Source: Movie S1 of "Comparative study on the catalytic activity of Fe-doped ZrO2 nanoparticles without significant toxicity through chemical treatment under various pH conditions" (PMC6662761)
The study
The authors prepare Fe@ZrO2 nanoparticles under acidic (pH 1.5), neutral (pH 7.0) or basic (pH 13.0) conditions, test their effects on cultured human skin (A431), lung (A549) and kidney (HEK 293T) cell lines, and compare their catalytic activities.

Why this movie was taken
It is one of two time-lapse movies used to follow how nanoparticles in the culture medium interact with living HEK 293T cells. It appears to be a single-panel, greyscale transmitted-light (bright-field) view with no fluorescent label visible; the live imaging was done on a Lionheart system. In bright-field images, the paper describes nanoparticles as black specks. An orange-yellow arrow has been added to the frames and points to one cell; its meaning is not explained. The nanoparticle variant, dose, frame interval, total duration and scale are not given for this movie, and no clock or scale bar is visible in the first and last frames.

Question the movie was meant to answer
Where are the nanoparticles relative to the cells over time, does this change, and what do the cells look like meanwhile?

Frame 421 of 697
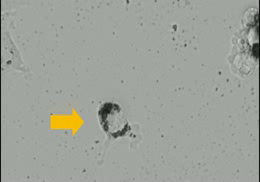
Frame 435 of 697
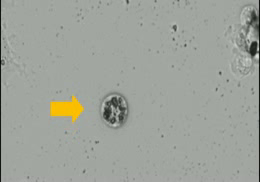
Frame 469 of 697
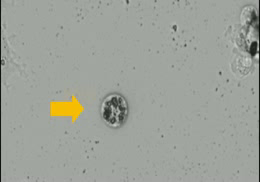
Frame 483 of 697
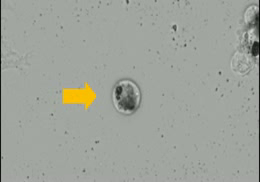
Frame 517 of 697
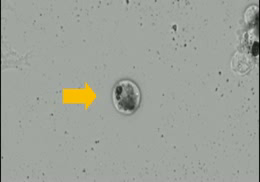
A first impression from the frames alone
Full rounding across two recorded moments, then re-attachment as one loaded cell with no visible division. The frames show an attached, polarised cell (421), a smooth sphere-like cell in two distinct stills (435-469 and 483-517), an angular re-attached cell (531-565), a bumpy oval (579-613) and one flat cell (627-697). No furrow or second daughter appears, and nearly all of the load stays in one cell. Earlier contractions always left a process or corner, so this rounding differs in degree. It is known that mitotic cells round, that arrested or cytokinesis-defective cells can respread undivided, and that interphase cells can round when adhesion falls. My inference is that mitotic slippage, failed cytokinesis, or a temporary adhesion loss linked to load or stress all fit. The failed-division reading is the most consequential, because it would make a viable-looking loaded cell polyploid. One cell without an untreated control cannot choose between them.

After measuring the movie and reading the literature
Particle-loaded cell rounds up, respreads without visible division
One kidney-derived cell packed with nanoparticles became a complete ball for two recorded time points and then flattened as a single cell still holding essentially all its particles, whereas the three marked loaded cells that rounded in two sister movies became two daughters.

What is missing comes first: this is one rounding in one cell, with no DNA, spindle or membrane label, no stated interval and no untreated movie. Whether it was mitosis, and whether particles mattered, is untested.

The reported event itself is real. HEK 293T cells that have swallowed dark Fe@ZrO2 clumps are filmed in bright field as 15 held stills joined by cross-fades. The marked cell is attached with processes in stills 1-9 (solidity 0.63-0.88), a near-sphere in stills 10 and 11 (0.97 both), angular in 12, a bumpy oval in 13, and flat in 14-15. Apparent double cells between holds are blends.

The load stayed in one cell. Summed optical density is 385 +/- 6 over stills 1-9, dips while the cell is thick, and returns to 378 and 387. In MovieS4 the same measure gives a parent near 2370 and daughters of 957 and 1414, so a split is detectable; in MovieS3 it is less exact, falling from 281 to 210 across a division. A detector that mostly finds the unloaded neighbour, though only partly in two stills, found no new cell, and a brightened view agrees.

In the sister movies, 3 of 3 marked cells with readable fate divided; two unmarked roundings were unreadable. Those marked cells were probably chosen for dividing, so this contrast is biased. It still shows what mitotic rounding looks like here, and makes slippage or failed cytokinesis my leading reading, at about 45%.

Temporary adhesion loss is nearly as likely, about 40%. The footprint shrank before rounding, the ball shifted about 18 px, and the clear zone afterwards was no larger (disc radius 6.7-7.8 px against 7.8-11.7 px before), which gives no support for a doubled nucleus. Interphase cells can round and respread after detachment.

The source paper does not report this. It says particles did not significantly alter morphology and plots bulk growth like control, although HEK 293T MTT readings at 100 ug/mL drop to about 65-70% by 72 h. The idea is known: PMC5127043 filmed failing cytokinesis in bead-loaded macrophages and counted binucleate cells; nanotubes, silica and silver have related reports, and HEK293 can fail without particles. Only the material and the load followed through one rounding are left as new. H2B plus a membrane label at short intervals, with and without particles, would decide.

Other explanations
1. Temporary adhesion loss of an interphase cell, then re-attachment: about 40%. For: area loss before rounding, about 18 px shift while round, angular re-attachment, clear zone not larger afterwards; forced detachment rounds interphase HeLa cells in about 15 min and they can respread. Against: clear zone lost and likeness to MovieS3 round cells, though thickness and defocus could hide a nucleus.
2. Complete division with a load-free daughter that left or was missed: about 8%. For: sparse stills, detector only partly sensitive to faint cells. Against: load fully back in one cell, no second outline, MovieS4 shared load 40:60.
3. Division then daughter re-fusion, or two overlapping daughters in still 13: about 4%. For: two dark bands in still 13. Against: one outline in stills 14-15.
4. Editing artefact or cell swap: about 3%. Against: substrate specks fixed to about 1 px, small displacements, matching load.

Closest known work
NEAREST: PMC5127043 (opened): 30 nm polystyrene beads give 9.97% binucleated macrophages against 0.83% in controls, with a movie of failing cytokinesis, raised rates in A549, HepG2 and HCT116, and no obvious cytotoxicity. Same: loaded viable cell fails to divide. Differs: particle, cells, and two nuclei were shown there. Left as new here: only the material (Fe@ZrO2), HEK 293T, and load followed through a rounding in 1 cell.
PMC4910772 (opened): long (about 20 um or more) multiwalled carbon nanotubes block cytokinesis on live imaging; short ones do not.
PMC6603987 (opened): silver nanoparticles in RPE-1; rounding over 3 h scored as arrest; more binucleate/abnormal nuclei; slippage or cytokinesis failure proposed.
PMC10464468 (opened): amorphous silica, cytokinesis failure and multinucleation in L-02 cells.
PMC5438690 (opened): HEK293 fail cytokinesis without particles in spheroids (28.2% binucleated at the surface; about 20 points above 2D).
PMC10165398 (opened): interphase HeLa rounding on forced detachment.
PMC7671523 (abstract only): asymmetric nanoparticle inheritance.
No search result described this for Fe-doped zirconia.

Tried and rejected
Cross-fade ghosts as a second daughter: excluded by using held stills. Dip in load in stills 10-13 as particle release: rejected, it returns in stills 14-15. Clear-zone size as a sign of a doubled nucleus: came out against (no enlargement); still 10's value lay at the rim of a hull probably widened by substrate specks and was not used. MovieS3 as a clean load-conservation control: only approximate (281 falling to 210). Second-cell detector: nothing found, but only partly sensitive. Dot in the clear zone as a particle trapped in the nucleus: not pursued, depth unknown. Rim-based sphere diameter: failed for still 10. MovieS2 rounding as a second case: too crowded.

